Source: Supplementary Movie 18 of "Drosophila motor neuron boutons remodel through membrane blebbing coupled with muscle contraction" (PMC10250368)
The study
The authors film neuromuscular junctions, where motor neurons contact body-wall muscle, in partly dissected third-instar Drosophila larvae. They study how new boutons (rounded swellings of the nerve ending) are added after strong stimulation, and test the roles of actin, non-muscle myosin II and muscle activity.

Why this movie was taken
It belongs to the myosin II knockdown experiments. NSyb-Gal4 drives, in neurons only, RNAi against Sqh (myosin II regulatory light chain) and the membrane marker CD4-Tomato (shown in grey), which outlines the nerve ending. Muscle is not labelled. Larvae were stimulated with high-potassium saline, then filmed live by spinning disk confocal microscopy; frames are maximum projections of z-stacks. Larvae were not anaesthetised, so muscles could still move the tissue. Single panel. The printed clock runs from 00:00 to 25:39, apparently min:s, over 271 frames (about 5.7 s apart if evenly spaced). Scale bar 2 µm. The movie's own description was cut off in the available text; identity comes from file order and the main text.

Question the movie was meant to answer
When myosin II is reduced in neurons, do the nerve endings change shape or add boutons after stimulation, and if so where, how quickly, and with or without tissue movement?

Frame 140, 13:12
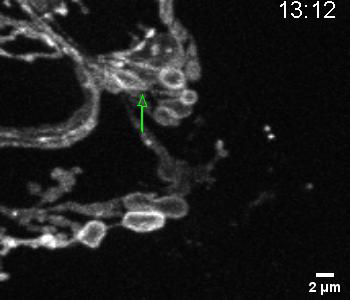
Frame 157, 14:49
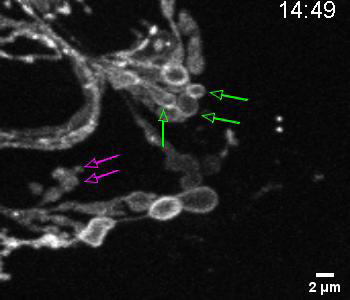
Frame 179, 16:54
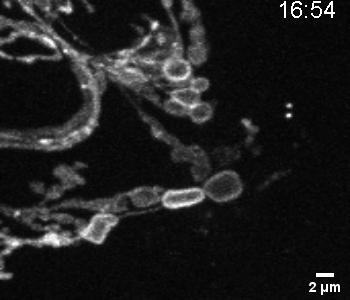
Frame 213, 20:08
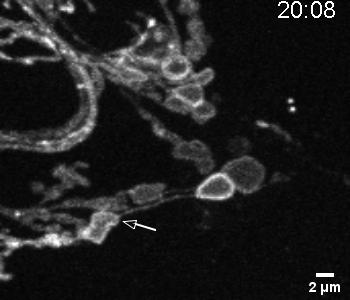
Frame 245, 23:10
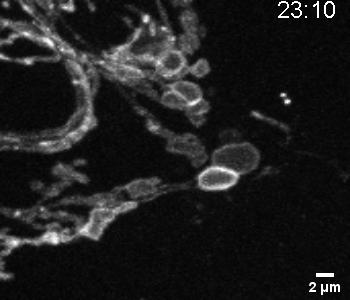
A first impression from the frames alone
One parent bouton buds twice from the tether side, the second compartment following the first one's path. Seen: the parent loses much of its outlined area as the first offspring forms by 13:12. The corner bearing the thread later sharpens (21:11), extends along the thread's path (22:42–23:10) and fills into a beaded compartment by 25:39, leaving a small remnant. Inference: the first tether, or the weak cortical site that made it, persists as a preferred route, so one bouton could be serially redistributed into a chain. A membrane tether could act as a conduit for cytoplasm. That would make budding partly a transfer of an existing bouton rather than net addition, which matters for counts of new boutons.

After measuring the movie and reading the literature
One nerve swelling buds twice along one thread
In one fly nerve ending with RNAi against myosin II, one swelling shed a bouton on a thin thread, widened in outline again, then sent out a second bouton from the corner holding the thread; the authors already outline both boutons in their figure.

The decisive tests cannot be made here: volume, cytoplasm flow and cortex state need other labels, and the event does not repeat. One of two parent boutons followed in this movie budded twice, and none of five other movies shows it. Everything below describes one event.

The double budding is real. At the first frame the bright parent already has a cap lying over a round core. The cap glides away and by frame 140 hangs on a thread. The visible core does not shrink, at about 6.3 to 6.7 µm² before and after (one reading 7.6). What the first reader took as parent loss is mostly this lobe leaving, although a projection hides how far the two lobes overlapped.

The parent's outline then widens, from 6.5 to 9.6 µm² by frame 188, and holds. Bright control areas shrink over the same period, so brightness is not the cause. But the part of the parent clear of a dim neighbouring branch gains only 24%, and much of the early gain is matched by a loss in the first offspring. Refilling from the nerve, return flow, and change of shape all remain possible.

The second bud forms at the corner that has held the thread without a break. The finger lies along the thread to about 0.3 µm, and the parent's outline falls by about 40% as the new compartment fills. That fits transfer of existing material in the second birth. It does not show that the thread chooses the site. The corner itself moves nearly 2 µm, and the neighbouring bouton sends its own offspring the same way on a parallel thread without budding again, so shared muscle geometry could set the direction. The final 2.3 µm separation coincides with movement of the distal chain, whereas the finger's start does not. A role for the thread as a conduit is weakly supported at best: the first offspring keeps its area during most of the second birth.

The source paper displays this event. Figure 5f outlines both compartments; the movie description speaks of bouton threads; Supplementary Figure 2 reports that most control boutons arise by splitting of existing ones. Supplementary Figure 19 plots time and size but no parent measurements. The nearest other paper opened, PMC6709223, shows rapid budding and separation, not serial budding from one parent, in the passages read. What remains is a modest unreported detail of a published event.

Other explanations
(1) Muscle pull or confinement sets one direction for every bud, no site memory (30%; can coexist). For: the dim neighbour sends its offspring the same way on a parallel thread; the last separation coincides with movement of the whole distal chain. Against: the finger starts at 237-240, before the largest tissue shift (0.08 µm, frame 245). Muscle is unlabelled, so force is untested. (2) A pre-existing lobe is unmasked or rotates into view (20%). For: the first bud was a cap at frame 1; the corner lobe is visible by 157. Against: the finger lengthens over more than 25 frames while the parent narrows (2.7 to 1.8 µm). (3) Exchange through the thread (10-15%). For: opposite area changes at 141-171. Against: the offspring regains area at 171-189 while the parent also grows, and is steady during most of the second birth. Its dip also follows changes of shape. (4) Finger from the dim branch or another depth (7%). Against: bright continuity with the parent; the dim remnant has its own thread. (5) Display, drift or splice artefact (under 3%): controls in checks.

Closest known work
Nearest: the source, PMC10250368 (opened), which displays this event and describes splitting, threads and base puncta. Nearest other paper opened: PMC6709223 (Vasin 2019, selected passages): a bouton filled with vesicles buds from a terminal branch and separates within minutes in high potassium; a second path has a filopodium before the bouton. Same: rapid budding and separation. Differs: no one parent budding twice along a thread in the passages read. Left as new: the parent's outline course between two births and the continuous attachment of the first thread to the second bud's corner, in one event. Abstracts only: PMC11706780 (axon pearling altered by myosin II inhibition), PMC9037949 and PMC5532237 (bleb site choice in Dictyostelium).

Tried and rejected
Loss of parent core in the first birth: not seen. Two-way exchange through the thread: mixed, early opposite changes for it, later behaviour against. Global brightness change as cause of the regrowth: rejected, controls fall. Overlap with the dim branch as cause: partly upheld, since the clear part gains only 24%. Volume balance: ellipsoid estimates for the first offspring swing from 12 to 24 µm³ with shape, so not used. Intensity balance in the second birth: parent loses 37k, finger gains 56-65k, but the finger overlies a dim branch. Fixed threshold lost the first offspring at frames 268 and 271; a check used a lower one. Searches 29, 30, 37 and 38 found nothing closer.

